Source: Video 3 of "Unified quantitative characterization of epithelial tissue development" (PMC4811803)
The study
The authors develop a method that measures how much cell divisions, rearrangements, size and shape changes, and cell loss each contribute to tissue deformation. They apply it to simulations and to Drosophila pupal epithelia.

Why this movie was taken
It is part of the basic description of the wild-type dorsal thorax (notum), a single-layered epithelium, in one living pupa. Cell outlines were labelled with E-Cadherin:GFP and imaged by spinning disk confocal at 25°C every 5 min; projected, stitched images were segmented and tracked. The frames show this computed output, not raw fluorescence. Printed clock: 11h30 to 30h45 after pupa formation (APF); scale bar 50 µm. Three panels show the same tissue. (a) Tracked cells: light, medium and dark green for one, two and three or more divisions; black, last five frames before delamination; red, fusing cells (usually segmentation errors); grey, first boundary layer; purple, new cells. (b) Trails of each cell centre over the last 10 images, same colours. (c) Patches, initially 40 µm squares, with arbitrary colours mirrored across the midline (cyan); daughters keep their mother's patch.

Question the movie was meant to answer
Where and when do cells divide, move and leave the tissue, and how do patches change size and shape?

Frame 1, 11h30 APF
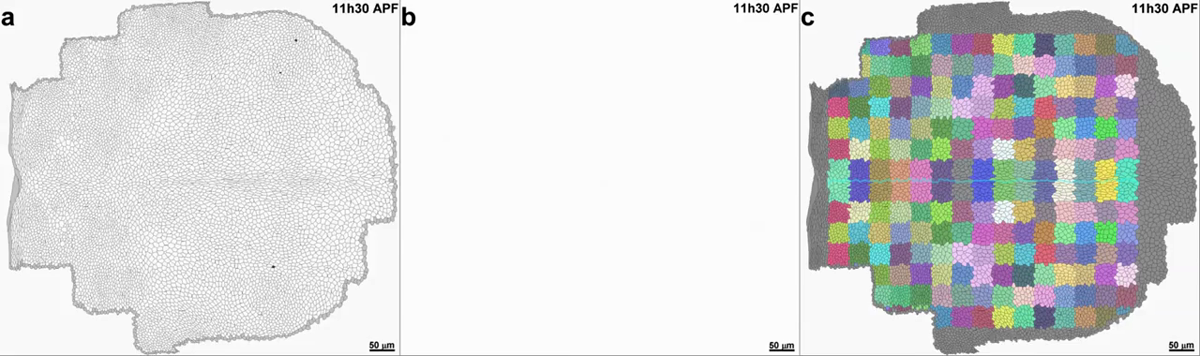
The dorsal thorax of the pupa is a single sheet of epithelial cells held together by E-Cadherin adherens junctions, whose outlines are mapped here. Actomyosin pulls on these junctions while adhesion keeps the sheet sealed, so cells can divide, exchange neighbours, change shape or delaminate without opening gaps. From other work, this tissue forms by fusion of the two wing-disc nota at the midline, then grows, flows and sculpts itself into the adult scutum and scutellum, while sensory organ precursors emerge within it. Tracking every cell and its descendants will show how much each behaviour contributes to deformation of the tissue.

At 11h30 APF the epithelium is continuous across the midline, and no cell yet carries a division label. Three isolated cells, all in the anterolateral scutum, are marked as about to delaminate, so cell loss is already occurring, though sparsely. Apical size is not uniform: small, crowded cells fill the posterior end, where the scutellum forms, and its flanks, with scattered larger cells among them; larger cells occupy the scutum, where those along the midline are drawn out lengthwise. These may reflect different histories, cell-cycle states or tensions. The blank trails and square patches only mean tracking starts here; they do not show a resting tissue.

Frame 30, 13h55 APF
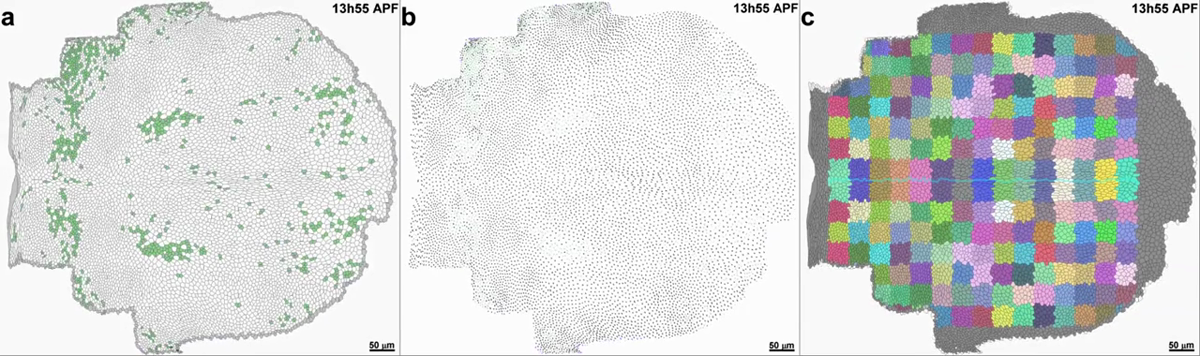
The notum has begun a patterned wave of cell division while the sheet as a whole hardly deforms. The first sister pairs appear by 11h50 in widely separated places, and more neighbours then divide until they form a band across the tissue near its posterior end, a paired cluster on either side of the midline, and paired anterolateral groups. By 13h55 scattered medial cells have divided too, and about 7% of the tissue belongs to divided cells. Nearly all share one division label, so this is a first tracked round.

The mirrored domains on the two sides argue for positional control rather than random timing. From other work, notum cells wait in G2, and removing the Cdc25 String delays their division (PMC4958321); regional String activity is a probable cause here, though not shown.

Cell centres have moved little and patches remain nearly square, with slightly longer trails near the posterior edge. Early divisions therefore mostly partition existing area among daughters, without yet producing large patch growth or flow. About 15 cells are marked for delamination in this interval, nearly all in the anterolateral scutum on both sides, so early loss is also regional.

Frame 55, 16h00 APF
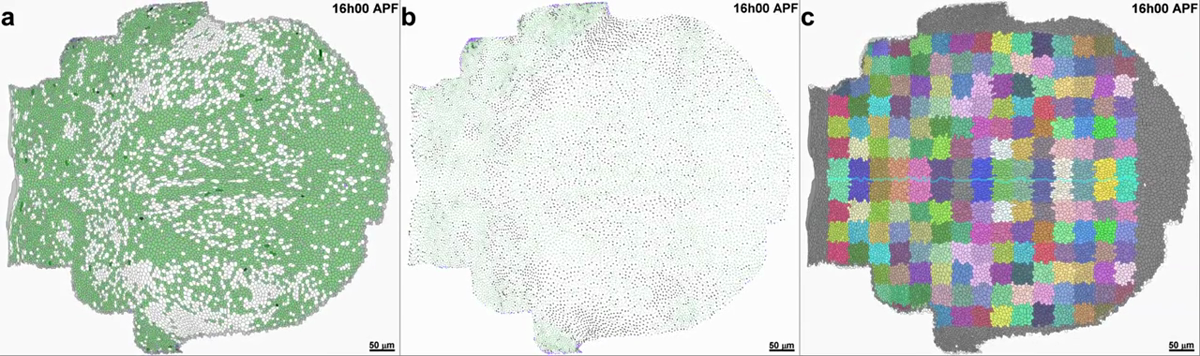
The notum epithelium has carried its first division round through most of the sheet in about two hours. The pace was modest until about 14h15, then rose sharply, with divided cells covering about a third of the tissue at 15h00 and over three quarters soon after 16h00: the paired anterolateral groups spread and merged across the anterior scutum by about 15h20, while scattered medial divisions multiplied and filled in toward the centre. Two lateral domains, one on each side, and an arc in the posterior scutum still hold many undivided cells, so mirrored positional timing persists. Such near-synchrony fits release of G2-held cells by String, though a travelling signal between neighbours is not excluded.

Isolated undivided cells remain inside divided regions, many looking larger and rounder than the surrounding daughters. Some may be late dividers or entering mitosis; others could be sensory organ precursors, which this movie does not label and which in other work begin dividing at about 16 hours (PMC8933001).

Patches stay nearly square and trails short, so even a near doubling of cells locally mainly subdivides existing area. Rare cells carry later-division labels. Delamination remains sparse, with about 20 cells leaving, mostly in the lateral scutum and posterolateral flanks and only a couple near the midline.

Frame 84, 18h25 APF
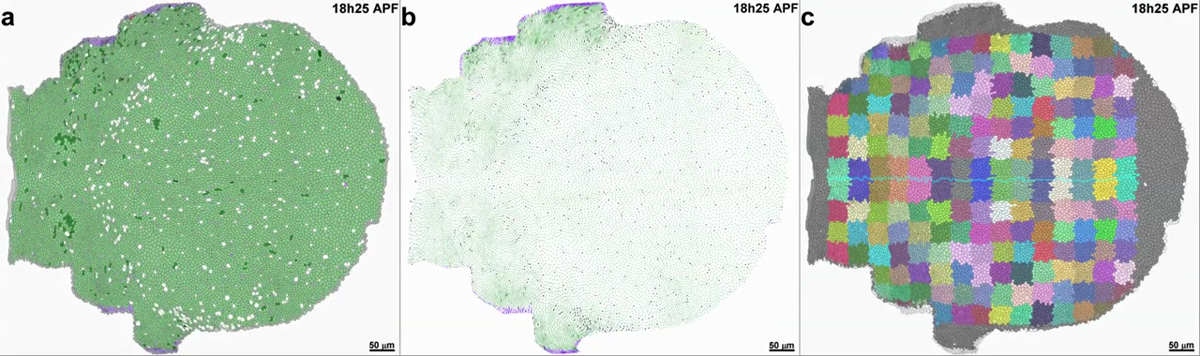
The notum epithelium has nearly completed its first division round and is starting a second, again in mirrored positions. The undivided lateral domains break up rapidly until about 17h10, then conversion slows, leaving isolated cells, an arc in the posterior scutum and a few groups at the lateral margins. Most undivided cells noted at 16h00 were therefore late dividers. The few still scattered singly could include sensory organ lineages, but nothing here identifies them.

Second-division daughters remain scattered until about 17h35, then form paired clusters near the posterior end by 18h25. This region divided early in the first round, so its cells may simply re-enter mitosis sooner, or a regional cue may trigger them.

Trails lengthen posteriorly and posterolaterally, while new cells enter at the outer posterolateral edges, suggesting that the tissue there is being drawn inward. Scutum patches stay nearly square. Delamination is more frequent, with about 40 cells leaving; many are lateral, but about a quarter now leave within some 25 µm of the midline, where from other work crowding promotes elimination (PMC12992536).

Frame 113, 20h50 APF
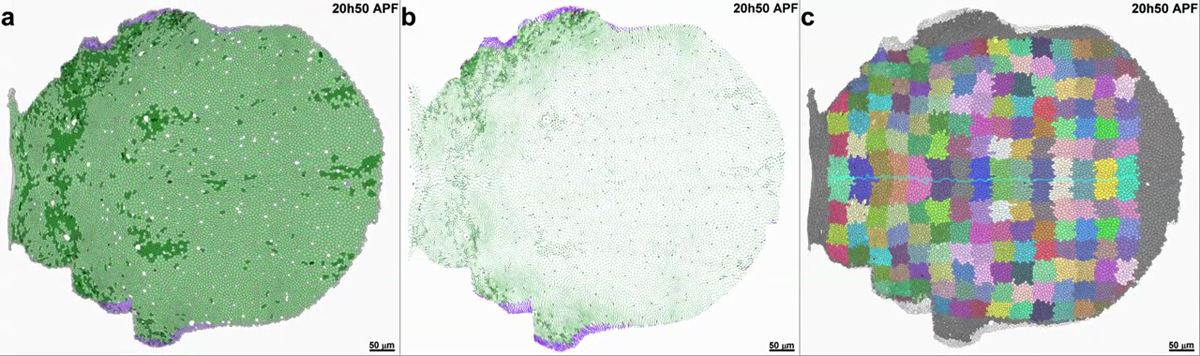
The notum epithelium is now restricting its second division round to selected mirrored territories, unlike the nearly sheet-wide first round, and has begun to shed cells in a file along its midline. The posterior paired clusters enlarge from about 18h50, link across the midline and reach the posterolateral flanks, forming an irregular band by 20h00. Separate groups grow from about 19h15 at the anterior midline, anterolaterally, and in two medial domains. Meanwhile the undivided arc of the posterior scutum dissolves, largely by 20h00, so its cells were late first-round dividers.

A few large cells persist undivided inside or beside second-division clusters. By position they are probably scutellar and dorsocentral macrochaete cells; the posterior scutellar lineage finishes dividing by about 5 hours APF (PMC3368872). Cues from such organs could promote nearby divisions, but shared positional patterning explains the association equally well.

Delamination rises clearly: roughly 35 of about 100 marked cells lie within some 25 µm of the midline, strung along the scutum. From other work, crowding drives this midline elimination (PMC12992536).

Cells move faster posterolaterally, with continued entry at the edges. Scutum patches remain nearly square, while the scutellar patch array is about 9% wider than at the start.

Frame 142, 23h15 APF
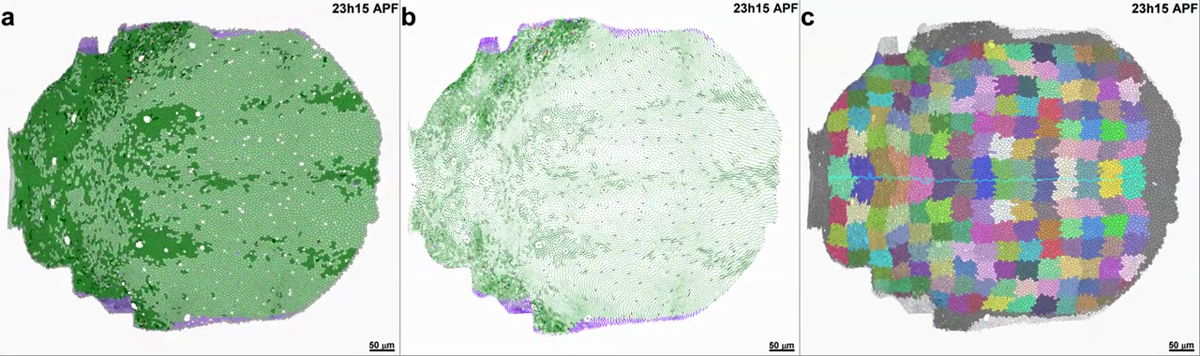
The notum epithelium now consolidates its second division round posteriorly, extends it anteriorly along selected tracks, and starts to flow toward the head. Separate posterior clusters fill in steadily from about 21h40 and are nearly continuous by 23h15. The medial pair grows anteriorly, and interrupted streaks form along the midline and at mirrored lateral positions. Between them, large territories stay at one division, so position still appears to govern whether cells re-enter mitosis, not only when. A few third-round cells appear posterolaterally.

Many small undivided cells in the posterior part disappear as a class, probably by dividing late. Those spaced in rows on the scutum persist and are probably bristle-organ cells with unscored divisions, since microchaete precursors start dividing at about 16 hours (PMC8933001). The large macrochaete cells widen apically, as growing socket or shaft cells would.

Motion is no longer mainly posterolateral: from about 21h30 the anterior scutum moves forward, the centre joins by about 22h30, and speeds reach about 7 µm per hour at the front while the scutellum hardly moves. The scutum therefore begins to lengthen and narrow, by some 5–8%, and the scutellar patches widen. Delamination continues along the midline and becomes dense on the posterolateral flanks, where exact counts are unreliable.

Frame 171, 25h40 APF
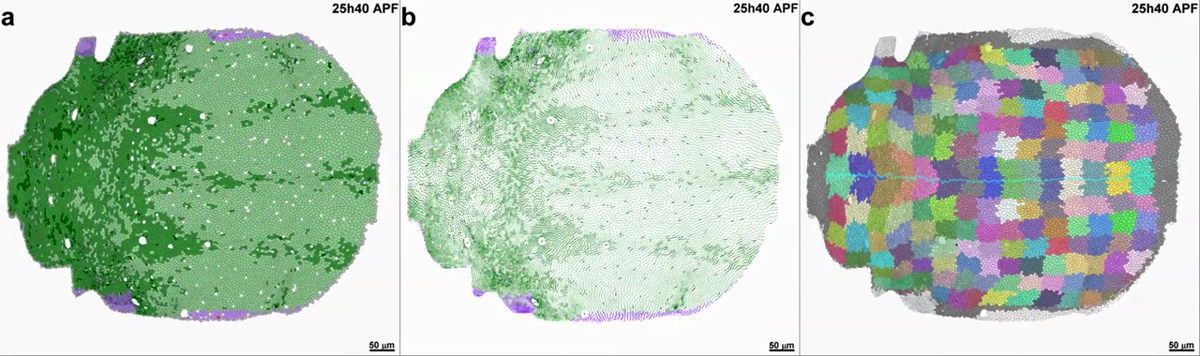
The posterior notum now largely completes its second division round, and small territories there enter a third. Islands of once-divided cells shrink steadily. Third-round daughters appear mostly singly until about 24h05, then gather beside large scutellar bristle cells on both flanks, more compactly on one, and near the posterior midline, enlarging most clearly by 25h15–25h40. The region that led the earlier rounds therefore keeps its proliferative lead, perhaps through sustained local String expression, although a cue from the bristle organs is possible for the flank clusters.

Anteriorly, few cells join the second round: narrow tracks along the midline and laterally remain separated by once-divided territories, as if most cells there have stopped cycling, at least for now.

The scutum keeps flowing toward the head while its lateral margins draw inward. Its anterior part is now about 11% longer and 11% narrower than at the start, whereas the scutellar patches have become about 16% wider, so the two regions deform in different directions. Patches alone cannot distinguish rearrangement from cell-shape change. Delamination continues along the midline and is densest posterolaterally, where third-round and departing cells are hard to separate.

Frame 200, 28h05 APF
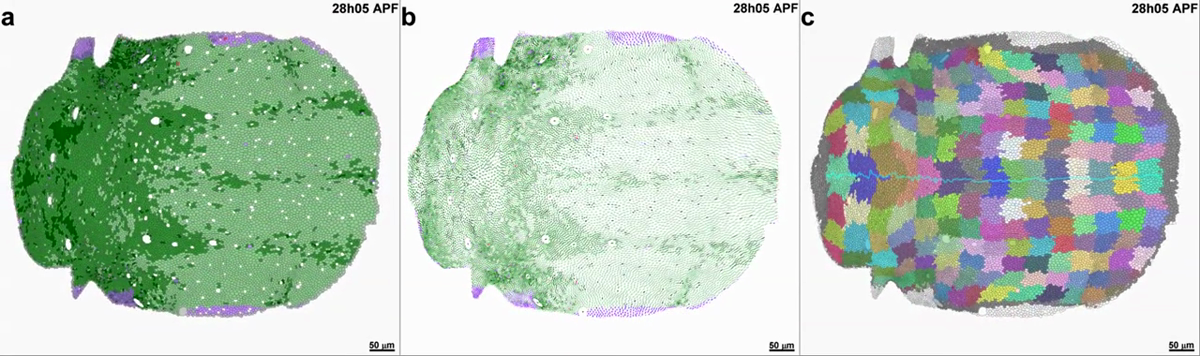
Proliferation in the notum epithelium is slowing and is now almost confined to the posterior. Third-round territories beside the scutellar bristle cells and at the posterior midline keep growing, more than doubling in area over these two and a half hours. Once-divided islands between scutum and scutellum shrink by about a third, and several persist. The scutum tracks gain little, strengthening the view that the cells around them have stopped cycling, probably in G1 or a prolonged G2.

Deformation continues without matching division anteriorly. Large dorsocentral bristle cells shift about 8–11 µm toward the head while the scutellar ones move about 2 µm or less, so the tissue between them lengthens as the lateral margins draw in. Rearrangement or cell elongation could do this. The scutellar patches also enlarge, and the scutellar edge beside the midline retracts and rounds, although edge cells lost from tracking may contribute.

Spaced undivided cells stay in place in rows and are probably bristle-organ cells with unscored divisions, since in other work microchaete precursors have divided by now. Delamination continues along the midline and on the posterolateral flanks, apparently less often than before.

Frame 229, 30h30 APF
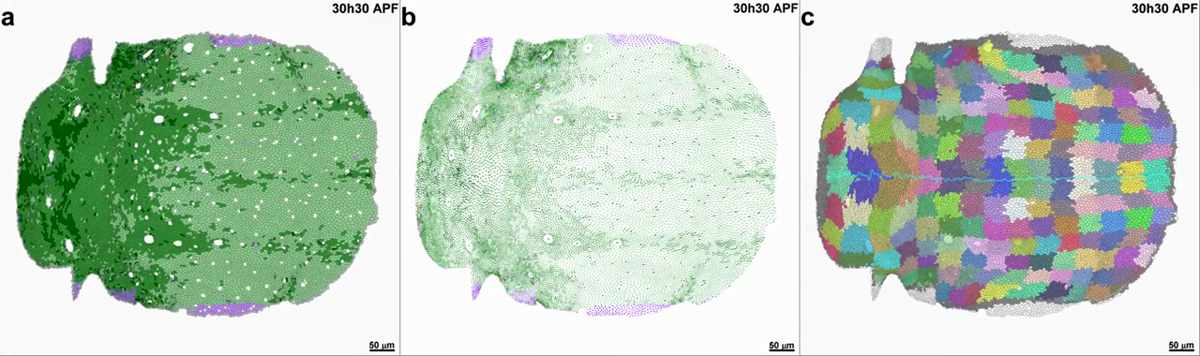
The notum epithelium has almost stopped dividing in the scutum, while the scutellum still adds a few third-round divisions and the posterolateral flanks remodel. Third-round territories beside the four scutellar bristle cells and at the nearby midline grow by about half, mostly by filling in and joining, while single once-divided islands and the narrow scutum tracks persist. Most scutum cells have therefore probably left the cycle, so the number of rounds looks settled there. Dorsocentral bristle cells and the rows of small undivided cells, probably microchaetes, have wider apices than before, consistent with growth of their outer cells.

The cleft between lateral scutum and the hinge-side arm deepens toward the midline by nearly 30 µm on one side, mostly between 28h45 and 29h45, then slows; the other side deepens less. The scutellar margin flattens at the midline. Local contraction or folding could do this, though cells lost from tracking also move the edge.

The scutum still flows toward the head, fastest at its front at about 5 µm per hour, and lengthens slightly with little further narrowing, so its deformation is slowing rather than over. The scutellar patches keep enlarging. Delamination continues along the midline and the posterolateral flanks.

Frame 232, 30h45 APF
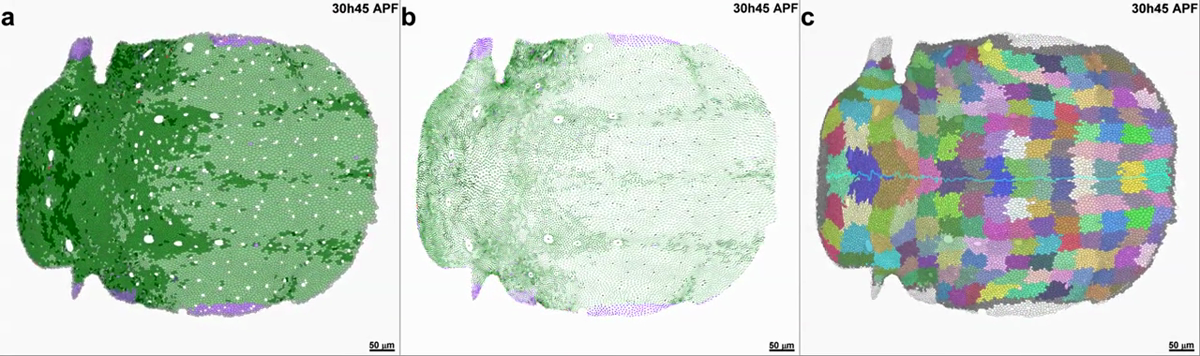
The notum epithelium does not visibly change in these 15 minutes: division territories, bristle-organ cells and patch outlines all hold their places, and only isolated cells are newly marked as leaving or fusing. With no new cluster of divisions, the scutum has probably finished its programmed rounds, although so short an interval cannot exclude rare late mitoses, least of all in the scutellum, where the third round was still creeping up shortly before.

Remaining motion is greatest anteriorly. Trails, which summarise the last 50 minutes or so, are longest in the front of the scutum, where cells still move toward the head, shorter in its centre, and shortest in the scutellum and its flanks, so the scutum is still being stretched slowly along the body axis, probably by junctional tension.

The end state separates proliferation from deformation. Most scutum cells divided only once, yet the anterior scutum is about 16% longer and 17% narrower than at the start; scutellar cells divided two or three times, and their patches are bent and about a fifth larger in area. The match is loose, since lateral scutum patches also elongate where most cells divided once. Rearrangement, cell-shape change and cell loss must therefore contribute, in proportions these maps alone cannot give.

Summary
The notum is a single-layered, E-Cadherin-joined sheet in which position sets how often cells divide and where they leave, while junctional forces probably reshape it. The scutellum, at the posterior end, is the most-divided region.

First divisions begin by 11h50, form a posterior band and mirrored clusters, and spread through most of the sheet by 16h00. The lateral domains follow by about 17h10, and an arc in the posterior scutum by about 20h00. A second round becomes clustered by 18h25, fills most of the posterior by 25h40, and elsewhere runs in narrow tracks along the midline and laterally. Third-round clusters appear in the scutellum after 24h05 and keep growing, more slowly, until the end, while the scutum tracks stop gaining by about 28h45.

Early divisions mainly partition existing area. Motion starts posterolaterally; from about 21h30 the scutum flows toward the head, reaching about 7 µm per hour at its front, while the scutellum hardly moves. The anterior scutum lengthens by about 16% and narrows by about 17%, the scutellar patches enlarge by about a fifth, the lateral clefts deepen, and dorsocentral bristle cells shift away from the scutellar ones. By 30h45 division has nearly stopped and the flow has slowed but not ended.

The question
The movie answers this largely. It is clear on division: nearly sheet-wide first round (16h00), selective second round (23h15), local third round in the scutellum (28h05). Motion is also well placed: trails are longest posterolaterally early on, then across the scutum from 23h15, and at its front at 30h45. Patches stay nearly square until about 20h50; later the anterior and lateral scutum patches stretch along the body axis, and the scutellar ones widen, bend and enlarge.

Cell loss is regional too. The first few dozen cells leave mainly from the anterolateral scutum and lateral flanks; from about 17h00 departures gather along the midline, forming a clear file by 20h50 that persists, and the posterolateral flanks become dense by 23h15. Each cell is marked only briefly and is hard to see among much-divided cells, so late rates and totals are approximate. The maps do not separate rearrangement from cell-shape change, and cells entering or leaving the field blur the margins.

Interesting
1. Second-round cells form longitudinal tracks through once-divided scutum (23h15 onward). A prepattern, perhaps related to tendon or bristle domains, could license re-entry into mitosis. The midline track overlaps the file of departing cells, so division and loss coincide there. The pattern is certain, the cause speculative. Image String and Stripe reporters with cell-cycle markers, then misexpress String between tracks.

2. Medial second-round clusters surround large undivided cells, probably dorsocentral bristle-organ cells, and third-round clusters lie beside scutellar ones. Organs might promote nearby division, or share its positional cue. I am confident of the association, not of causation. Ablate or genetically remove single organs early and compare with the intact side.

3. The lineage boundary along the midline becomes jagged posteriorly, where divisions are most numerous, but looks straighter in the anterior scutum (28h05, 30h45). Repeated division and rearrangement may interdigitate left and right descendants. Confidence is low to moderate, since tracking errors could add jaggedness. Mark one side by photoconversion and block late divisions with Tribbles.

